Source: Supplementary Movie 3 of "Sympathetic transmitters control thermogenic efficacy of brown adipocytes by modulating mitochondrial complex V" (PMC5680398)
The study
The authors culture brown adipocytes from the interscapular brown fat of 3- to 4-week-old C57BL/6J mice and image live cells to test how the sympathetic transmitters norepinephrine (NE) and ATP affect heat production, mitochondrial membrane potential, pH, calcium and ATP.

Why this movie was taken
It records the thermal signal during co-treatment with 0.1 µM NE and 10 µM extracellular ATP. Cells carry two mitochondrial dyes, thermosensitive RhB-ME and Rh800, which is insensitive to temperature. Each pixel shows the Rh800/RhB-ME ratio in pseudocolour (bar: blue low, through green, yellow and red, to white high); a higher ratio is read as a warmer signal. Background and low-signal pixels were removed, and the images were smoothed before the ratio was taken. Single panel, confocal, 40x objective. The printed clock runs from -5.0 to 45.0 min, about 1 min per movie frame (acquired every 30 s); the label NE+ATP marks treatment. Scale bar 20 µm.

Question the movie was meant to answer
Does the thermal ratio change after NE and ATP are added, in which cells, when, and by how much?

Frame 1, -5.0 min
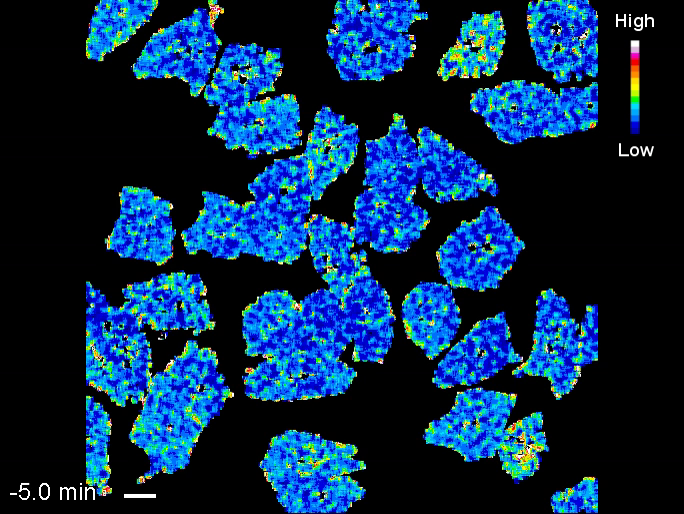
These brown adipocytes, cultured from mouse interscapular fat, are heat-producing cells packed with mitochondria and lipid droplets. In brown fat generally, sympathetic nerves release NE, which acts through β-adrenergic receptors, cAMP and PKA to drive lipolysis. The freed fatty acids fuel respiration and activate UCP1, which lets protons back across the inner membrane without making ATP, so the energy of the gradient leaves as heat. ATP is co-released with NE and acts on purinergic receptors, often raising calcium. The experiment asks what both transmitters together do to mitochondrial heat output. RhB-ME dims as mitochondria warm while Rh800 does not, so their ratio should rise; but both dyes are held in mitochondria by membrane potential, so unequal loss on depolarisation could also shift it.

Five minutes before treatment, the cells are at rest: nearly all of the roughly 30 adipocytes, isolated or touching, sit near the low end of the ratio, as expected if UCP1 is largely inhibited. Two small cells, one near the top right and one at the lower right, already read higher. The separate dye channels show that each holds only about 40% of the average RhB-ME and half the Rh800, so they are poorly loaded or weakly polarised, and their ratio is not good evidence of heat. Small gaps inside cells are places where both dyes are faint, such as nuclei. Scattered high points at cell margins fall where dye is sparse and the ratio is noisy, so I would not call them hot mitochondria.

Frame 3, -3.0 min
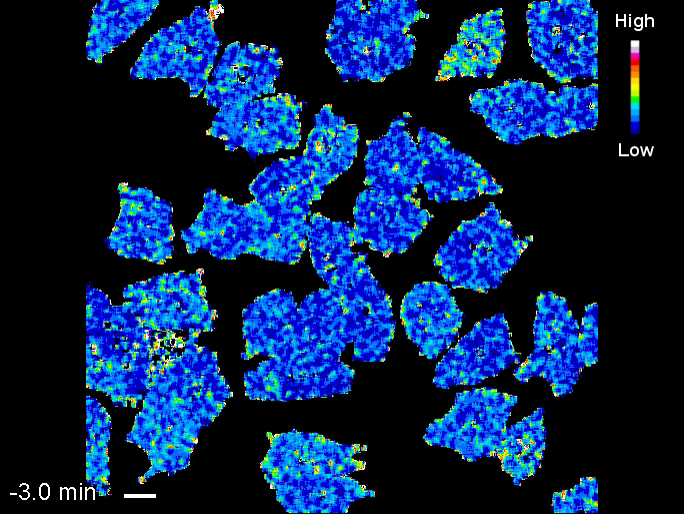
The adipocytes are still at rest, with no transmitter yet added, and almost all of them hold a low ratio. This fits mitochondria whose UCP1 stays largely inhibited while fatty-acid supply is low. If anything, many cells read marginally lower than two minutes ago, but both dyes stay within about 1% of their starting level, so this small drift is not a change in the mitochondria. The small upper-right cell stays above its neighbours, so its difference is persistent, whereas the lower-right one has eased somewhat, which argues against steadily mounting stress there.

At lower left, the space between three adipocytes fills progressively with broken, very high and very low points. Probably a thin or out-of-focus cell edge has just passed the signal cutoff, making its ratio unreliable; I would not read it as local heating. Several gaps inside cells also close, far too quickly for resting lipid droplets or nuclei to vanish and with steady dye around them, so these are dim regions crossing the cutoff.

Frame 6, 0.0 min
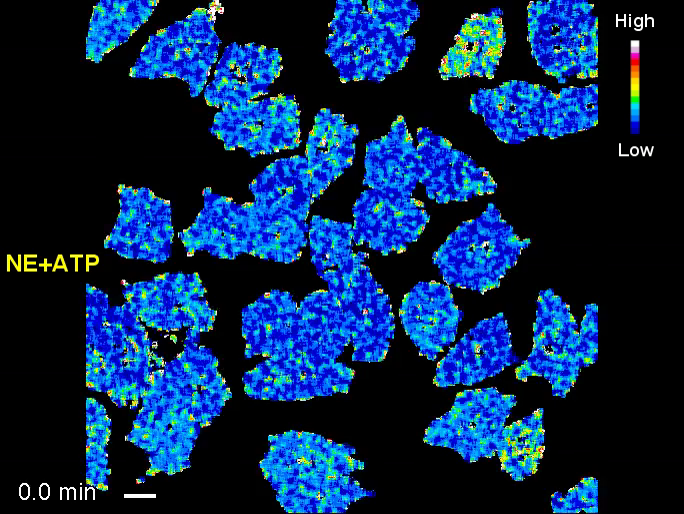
NE and ATP reach the adipocytes only now, so this frame is the baseline. Nearly all cells still hold a low ratio, and the small rise in several of them at -2 min has faded, as has the slight downward drift I noted earlier; both look like flicker. No response is expected yet, because the receptor-to-cAMP-to-lipolysis relay generally needs time before freed fatty acids can activate UCP1.

The small upper-right cell seems to be an exception, its ratio climbing until about -1 min and staying raised, before any transmitter could act. Its two dyes, though, stay faint and nearly steady, and their whole-cell ratio does not climb, so this is noise in a dim cell rather than spontaneous heating or depolarisation. The small lower-right cell also ends higher on equally faint dye. Neither cell is a clean reporter of the treatment.

The space between the three lower-left adipocytes largely empties again, supporting a signal near the cutoff rather than local heat.

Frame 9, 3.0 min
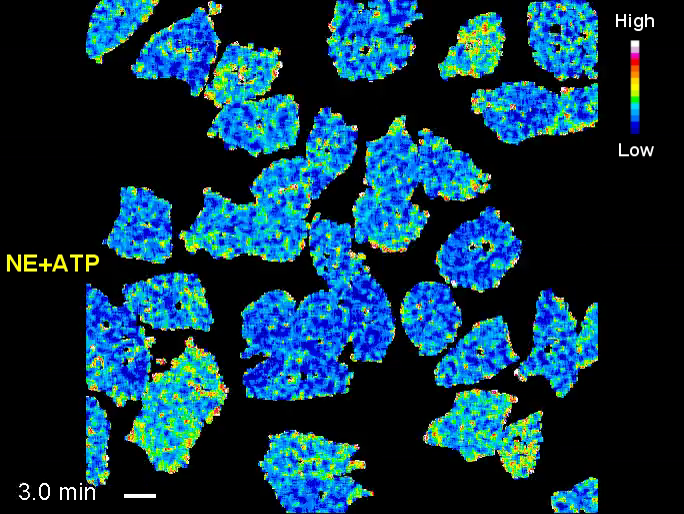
A subset of adipocytes now begins to respond, about 3 min after NE and ATP arrive. The ratio stays near baseline through 2 min, then jumps toward mid-scale across the large lower-left cell, the cell beside the small lower-right one, and a small cell in the upper-left group. Several central cells rise slightly, while the left-hand cells of the cluster just below centre stay low. The delay fits a relay through cAMP and lipolysis to UCP1. Purinergic calcium could contribute: in the companion recording of ATP alone, most cells raise calcium within 1 min and peak near 2 min.

The large lower-left cell climbs well above the two cells it borders, arguing against uniform bath warming. In it and in the lower-right responder, RhB-ME has dimmed by about a fifth while Rh800 is unchanged. Heating would do this, but warming brown adipocytes by 10 °C, from 27 to 37 °C, dims RhB-ME by only about 12% [PMC9449420], so RhB-ME leaving first as mitochondria depolarise probably contributes. Heat also crosses a cell width in milliseconds, so such contrasts reflect mitochondrion-local conditions.

The rise exceeds earlier flicker but rests on one time point. The two initially high small cells hold too little dye for their swings to be read as heat.

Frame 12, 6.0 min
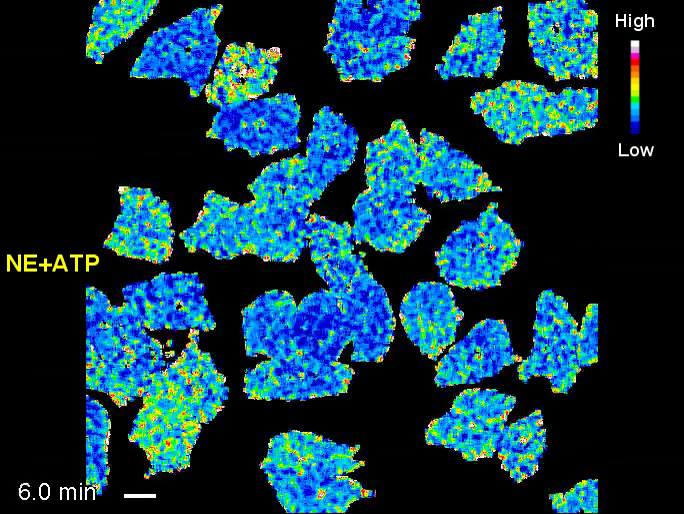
The response to NE and ATP becomes sustained in about two-thirds of the adipocytes. After a brief dip across much of the field at 4 min, which the dye signals themselves do not share, the ratio rebounds by 5 min and largely holds at 6 min. The small upper-left adipocyte and the large lower-left cell average about 40% of the scale, with patches in the upper scale in the small one; the isolated cell at mid-left and the upper-right pair join them. These cells are also depolarising: by 6 min the small upper-left one has lost about two-thirds of its RhB-ME and a third of its Rh800, and the lower-left one half of its RhB-ME. UCP1 opening would do this, but unequal dye loss now inflates the ratio.

The two adipocytes flanking the small upper-left responder return to baseline ratio, yet they are not silent: from about 4 min both dyes accumulate in them, by about 20 to 30%, which points to hyperpolarisation. In other work, β-adrenergic stimulation likewise splits brown adipocytes into depolarising and hyperpolarising groups [PMC9449420]. The left-hand cell of the cluster below centre briefly gains both dyes at 5 min and then starts to lose them.

The small upper-right cell falls in ratio as its faint RhB-ME nearly doubles, so it is gaining dye rather than cooling.

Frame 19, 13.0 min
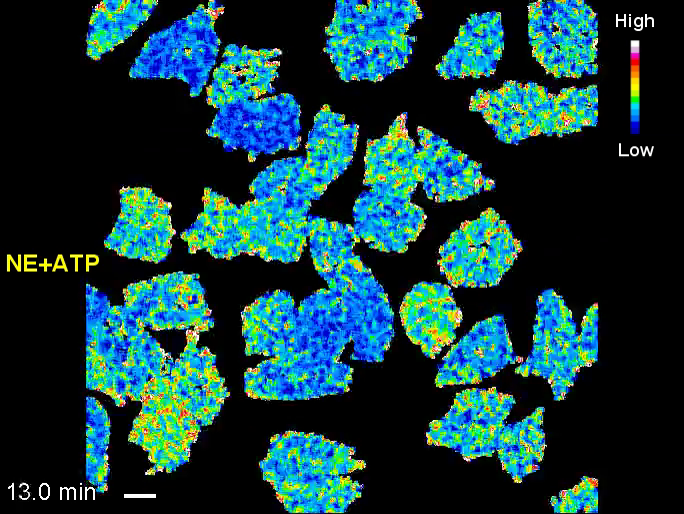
The response to NE and ATP now spreads to adipocytes that were slow at first. After a dip at 8 min shared by responders and non-responders but absent from the dye signals, the ratio rises from 9 min. The cell just above the large lower-left responder climbs from low to about a third of the scale, and the round cell right of the cluster below centre builds its small early step to nearly 40%. The left-hand cell of that cluster switches from about 7 min: having briefly gained both dyes, it loses half of its starting RhB-ME by 13 min. Other work saw brown adipocytes polarise slightly before depolarising as UCP1 engages, after delays of many minutes [PMC5518710]. Staggered onset would fit cells needing different times to free enough fatty acid, though I am guessing at that cause.

The large lower-left cell strengthens, whereas the small upper-left responder falls back and stays gap-ridden. Most of its dye had already gone by 6 min and none returns, so it remains depolarised and its later ratio is a poor thermometer.

The two adipocytes flanking it and the middle cell of the cluster keep a low ratio while both dyes go on accumulating in them, so they answer the transmitters with hyperpolarisation rather than warming.

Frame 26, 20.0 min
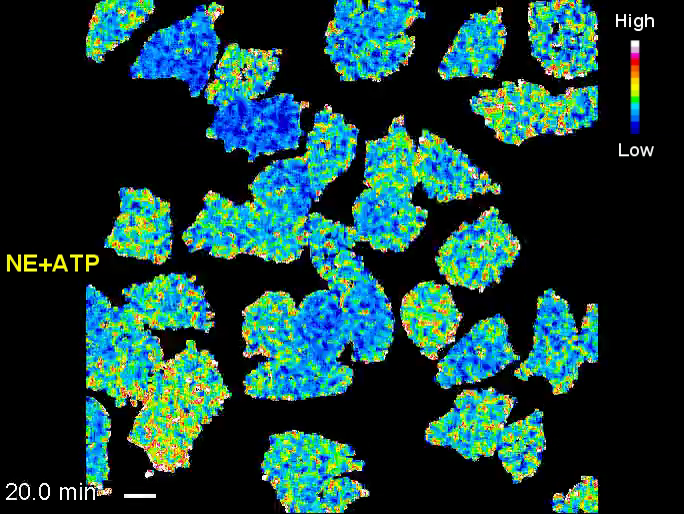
The responding adipocytes now hold a plateau under continued NE and ATP, while a few slower ones still creep upward. Apart from a dip shared across the field at 17 min, which reverses within a minute and has no counterpart in either dye, the large lower-left cell and the round cell right of the central cluster stay high. Steady output would fit continuing lipolysis keeping UCP1 active, though the ratio shows neither directly; the dyes show that these mitochondria stay depolarised. The left-hand cell of that cluster and the cell bordering the large lower-left responder edge higher by 20 min, but this last step is close to flicker.

The two adipocytes flanking the small upper-left responder remain low in ratio and keep gaining both dyes, now about 1.4 to 2 times their baseline. Bath warming or bleaching cannot explain cells that brighten while others dim; sustained hyperpolarisation can. Within the large lower-left cell, the end away from its neighbours reads highest. Heat would even out far faster than this difference persists, so local mitochondrial state or dye retention probably contributes. The small upper-left responder stays moderately raised on the little dye it has left.

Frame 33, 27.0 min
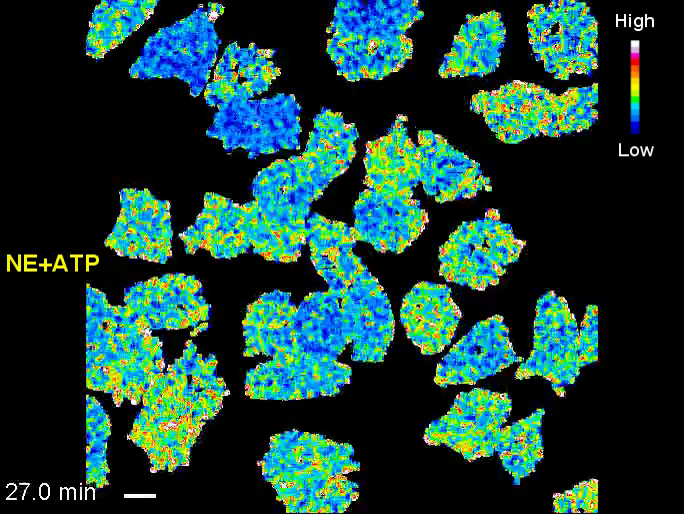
The responding adipocytes sustain their raised ratio nearly half an hour into NE and ATP, with little further average rise. The large lower-left cell and the round cell right of the central cluster stay among the highest despite a field-wide dip at 25 min that largely reverses by 26 min. The round cell eases at 27 min, too briefly to call desensitisation. The upper cell of the trio right of centre gains signal over 26 and 27 min, a small step on a rise that began near 3 min, and the cell bordering the large lower-left responder also ends higher. The left-hand cluster cell slips back, so its earlier step was probably flicker.

The large lower-left cell still reads highest in its outer half, though the difference is modest and its brightest patches shift from minute to minute, so a lasting difference in mitochondrial state or dye retention is likelier than a fixed hot domain. The two adipocytes flanking the small upper-left responder remain low in ratio as their dyes build up further, so their hyperpolarised state persists. Small dye-poor gaps appear in several cells by 27 min; the average dye signal barely moves, so dim patches crossing the cutoff explain them, on top of the depolarisation that already complicates a purely thermal reading.

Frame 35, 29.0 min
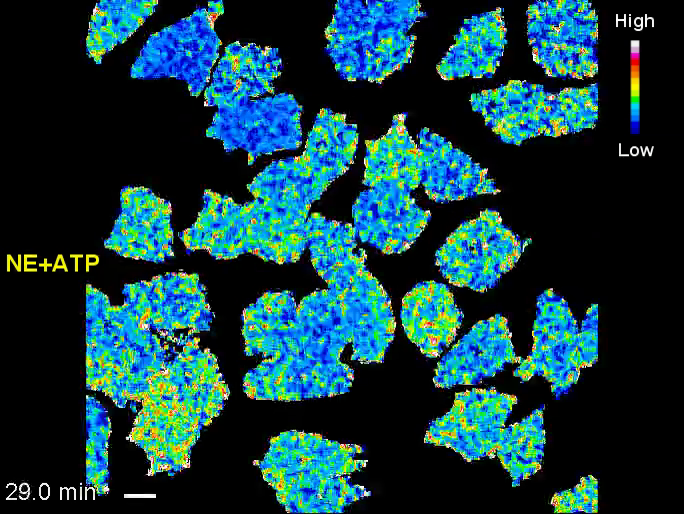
The strongest responders keep their raised ratio under NE and ATP, while many other adipocytes read lower by 29 min. The large lower-left cell and the round cell right of the central cluster still stand out. The round cell recovers by 28 min, so its earlier easing was not desensitisation. The upper-right pair drops by 28 min, and the upper cell of the trio right of centre and the cell bordering the large lower-left responder also slip back, so their late gains were probably flicker.

As the ratio dips, dye-poor gaps close in several cells and faint signal refills the space between the lower-left adipocytes. The separate dye channels show no matching gain or loss on either side of this dip, so the mitochondria neither repolarise nor refocus; near-threshold pixels entering the ratio probably pull it down, and waning UCP1 activity cannot be judged from such a dip. The two adipocytes flanking the small upper-left responder remain low, so the selectivity persists.

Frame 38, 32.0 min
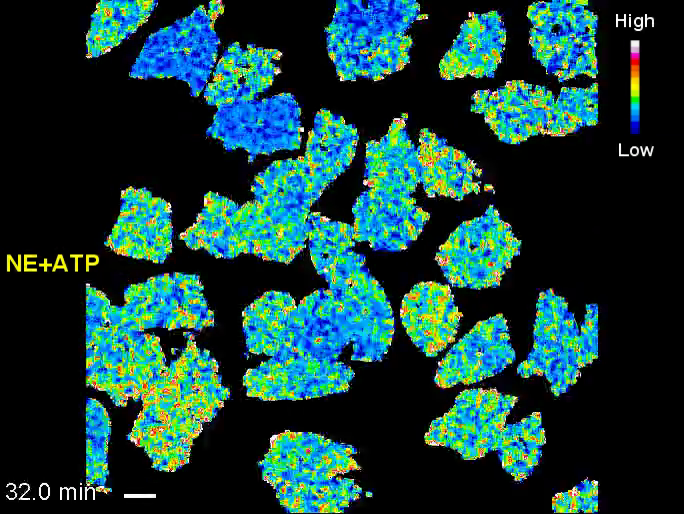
The adipocytes keep up their selective response to NE and ATP, so the drop at 29 min was not waning UCP1 activity. The ratio rebounds at 30 min, dips across much of the field at 31 min and recovers by 32 min. Each dip coincides with faint signal refilling the space between the lower-left adipocytes, and each rebound with its emptying, while both dyes stay level across the field. This points to near-threshold signal entering the ratio rather than mitochondria switching heat output every minute.

The right-hand cell of the trio right of centre behaves differently: it climbs from low at 29 min to mid-scale and stays raised through the 31-min dip, reading higher still at 32 min. It is losing both dyes at the same time, RhB-ME faster, with about half of each gone between 29.5 and 32.5 min. That is a second, rapid depolarisation in a cell that had already responded modestly since about 3 min, and unequal dye loss is a likelier cause of its climb than late heating. The cell bordering the large lower-left responder is high again, so I was probably too quick to call its late gain flicker. The two adipocytes flanking the small upper-left responder remain low.

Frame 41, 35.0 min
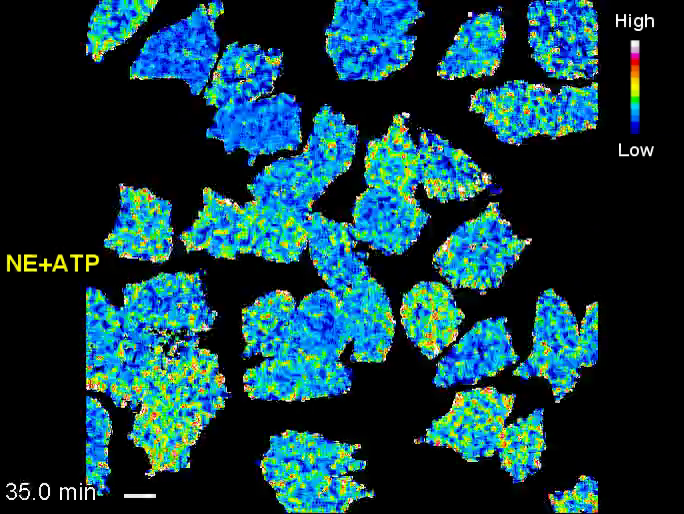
The adipocytes still respond selectively 35 min into NE and ATP, with no sign that the responders as a group are shutting down. The large lower-left cell strengthens to a peak at 34 min, most at its outer end, then drops by 35 min together with much of the field. Signal refills the space beside it at that moment, as in earlier dips, and neither dye changes, so near-threshold signal in the ratio explains this better than UCP1 switching off within a minute.

The right-hand cell of the trio peaks at 34 min and then falls by a third, well beyond its neighbours, becoming patchy. Its mitochondria have collapsed: by 33.5 min RhB-ME is down to about 14% and Rh800 to about a third of baseline, and neither returns, while the two cells touching it keep theirs. Its late ratio therefore rests on almost no dye. Loss of membrane potential, perhaps in a failing cell, fits this better than a burst of heat.

The larger cell of the lower-right pair rises to 34 min and then dips with the field, so its response probably continues. The two adipocytes flanking the small upper-left responder stay low.

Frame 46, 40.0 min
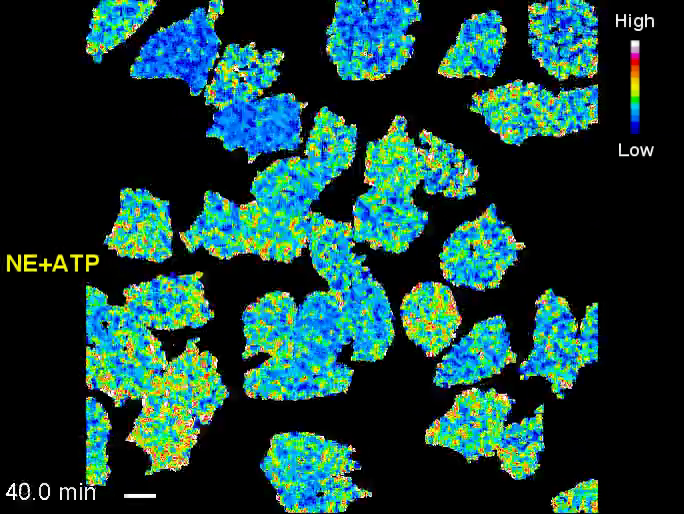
The strongest responders show no sign of switching off 40 min into NE and ATP. The drop at 35 min reverses by 37 min, partly returns at 38 min, and by 40 min the large lower-left cell and the round cell right of the central cluster are again high. Sustained lipolysis feeding UCP1 would fit, though neither is measured. The space between the lower-left adipocytes empties at 37 min, refills at 38 min and empties again by 40 min while both dyes stay level, so faint signal at the cutoff, not mitochondrial activity, still probably drives these swings.

The cell bordering the large lower-left responder also ends higher, making its late response more credible. The right-hand cell of the trio stays patchy and loses its tip by 40 min because it has regained neither dye; its mitochondria remain collapsed and its ratio no longer reports temperature. The larger lower-right cell stays raised. The two adipocytes flanking the small upper-left responder remain low even as others rebound, and by now hold about 1.6 to 2 times their baseline RhB-ME and more than twice their Rh800, so their hyperpolarisation has lasted through treatment so far.

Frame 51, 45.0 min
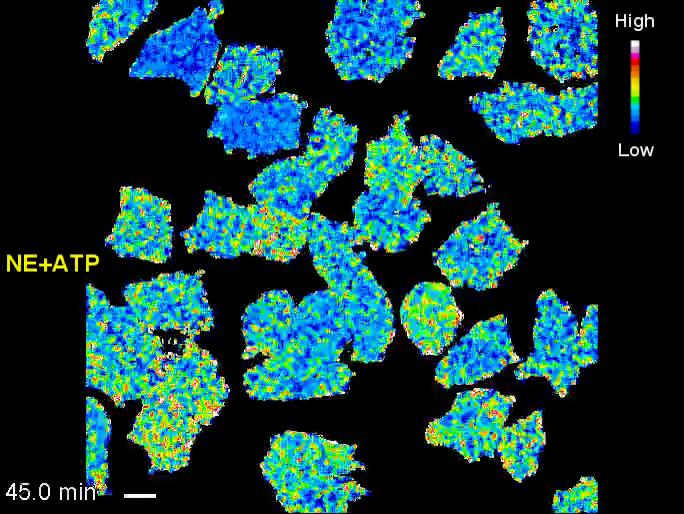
The adipocytes end the recording with the response to NE and ATP still uneven, and one cell makes a second, abrupt step. In the touching pair left of centre, the right-hand cell, already moderately raised, climbs at 42 min, holds about 42% of the scale through 44 min as much of the field dips, and is still raised at 45 min, while its partner changes little. Between 40.5 and 43.5 min it loses half its RhB-ME and about a third of its Rh800; the partner loses neither. This is a sudden depolarisation confined to one cell, so unequal dye loss can account for the rise, with or without a burst of UCP1 heat.

The large lower-left cell weakens at 42 to 43 min as signal refills the space beside it, then partly recovers; the round cell stays high. The cell bordering the lower-left responder slips back slightly but stays above its baseline. Gaps close in the small upper-left responder, yet it holds only about 40% of its RhB-ME and half its Rh800, so its dye loss is lasting. Its two neighbours never rise in ratio and end with roughly twice their starting dye. Overall, the movie supports a heterogeneous, sustained ratio increase beginning near 3 min, but depolarisation accompanies it and no temperature change in degrees can be given.

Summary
Brown adipocytes make heat when NE, through β-adrenergic receptors, cAMP and lipolysis, supplies fatty acids that activate UCP1, letting protons re-enter mitochondria without making ATP. Purinergic signalling by ATP may contribute through calcium. None of these steps is measured here; the movie shows only the Rh800/RhB-ME ratio, and the separate dye channels of the same cells add a view of mitochondrial potential.

From -5 to 0 min nearly all cells read low, except two small, weakly loaded cells. After NE and ATP, the ratio stayed near baseline until about 2 min, then rose at 3 min in a subset, notably the large lower-left cell, and by 5 min in about two-thirds. Between 7 and 13 min slower cells joined or strengthened, and responders held a plateau from about 20 min to the end. Most lost RhB-ME and, less, Rh800, so they depolarised. Two cells flanking the small upper-left responder never rose; both dyes accumulated in them, so they hyperpolarised. One cell right of centre collapsed at 30 to 33 min, losing nearly all RhB-ME and most Rh800, and one left of centre depolarised further near 42 min. Brief field-wide dips are absent from the dye signals and probably come from faint pixels at the cutoff.

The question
Partly answered. The ratio rises after treatment, first at about 3 min (compare -5 and 3 min), and eventually in about 30 of 34 cells; two stay flat. The field average goes from about 18 to 31% of the colour bar; the large lower-left and round cells go from about 19 to just over 40% (20, 32 and 45 min). How much of this is heat is unresolved. The lower-left cell loses about three-quarters of its RhB-ME and half its Rh800, whereas warming such cells from 27 to 37 °C dimmed RhB-ME by only about 12% [PMC9449420]; uncoupling with unequal dye loss must explain much of the change. The flat, brightening cells exclude bath warming or bleaching. In the companion movie of NE alone, the ratio rises only between 5 and 7 min and in about half of the cells, as in earlier work where 59% responded [PMC5719795]. ATP may therefore hasten or widen the response, but one field of each cannot establish synergy, and there is no vehicle control among these movies.

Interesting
1. The two low-ratio cells end with 1.7 to 2 times their RhB-ME and 2.2 to 2.6 times their Rh800, so they sense the treatment but polarise instead of warming. Their mitochondria may run ATP synthase in reverse, as proposed for a hyperpolarised group after NE [PMC9449420], or respire harder with UCP1 closed. I am confident of the dye gain, less of the cause. Test: add oligomycin, then stain the same cells for UCP1 and β3-receptors.

2. Two cells that had already responded depolarised abruptly and alone, at 30 to 33 and 41 to 43 min, without their neighbours, and the left-hand cluster cell gained dye before losing it at 6 to 8 min. A threshold in fatty acids or mitochondrial calcium might trip UCP1 or a permeability transition. Confidence is high for the dye loss, low for the trigger. Test: image mitochondrial calcium with Rh800, with and without cyclosporin A.

3. Onset differs between cells, even touching ones, from 3 to beyond 10 min. Lipid stores or lipolysis rate might set the delay. In the companion movie of ATP alone, calcium peaks in most cells near 2 min and is back to baseline by about 14 min, so calcium alone does not explain the spread or the plateau. Test: image cAMP, calcium and ratio together, and bypass receptors with forskolin or fatty acids.

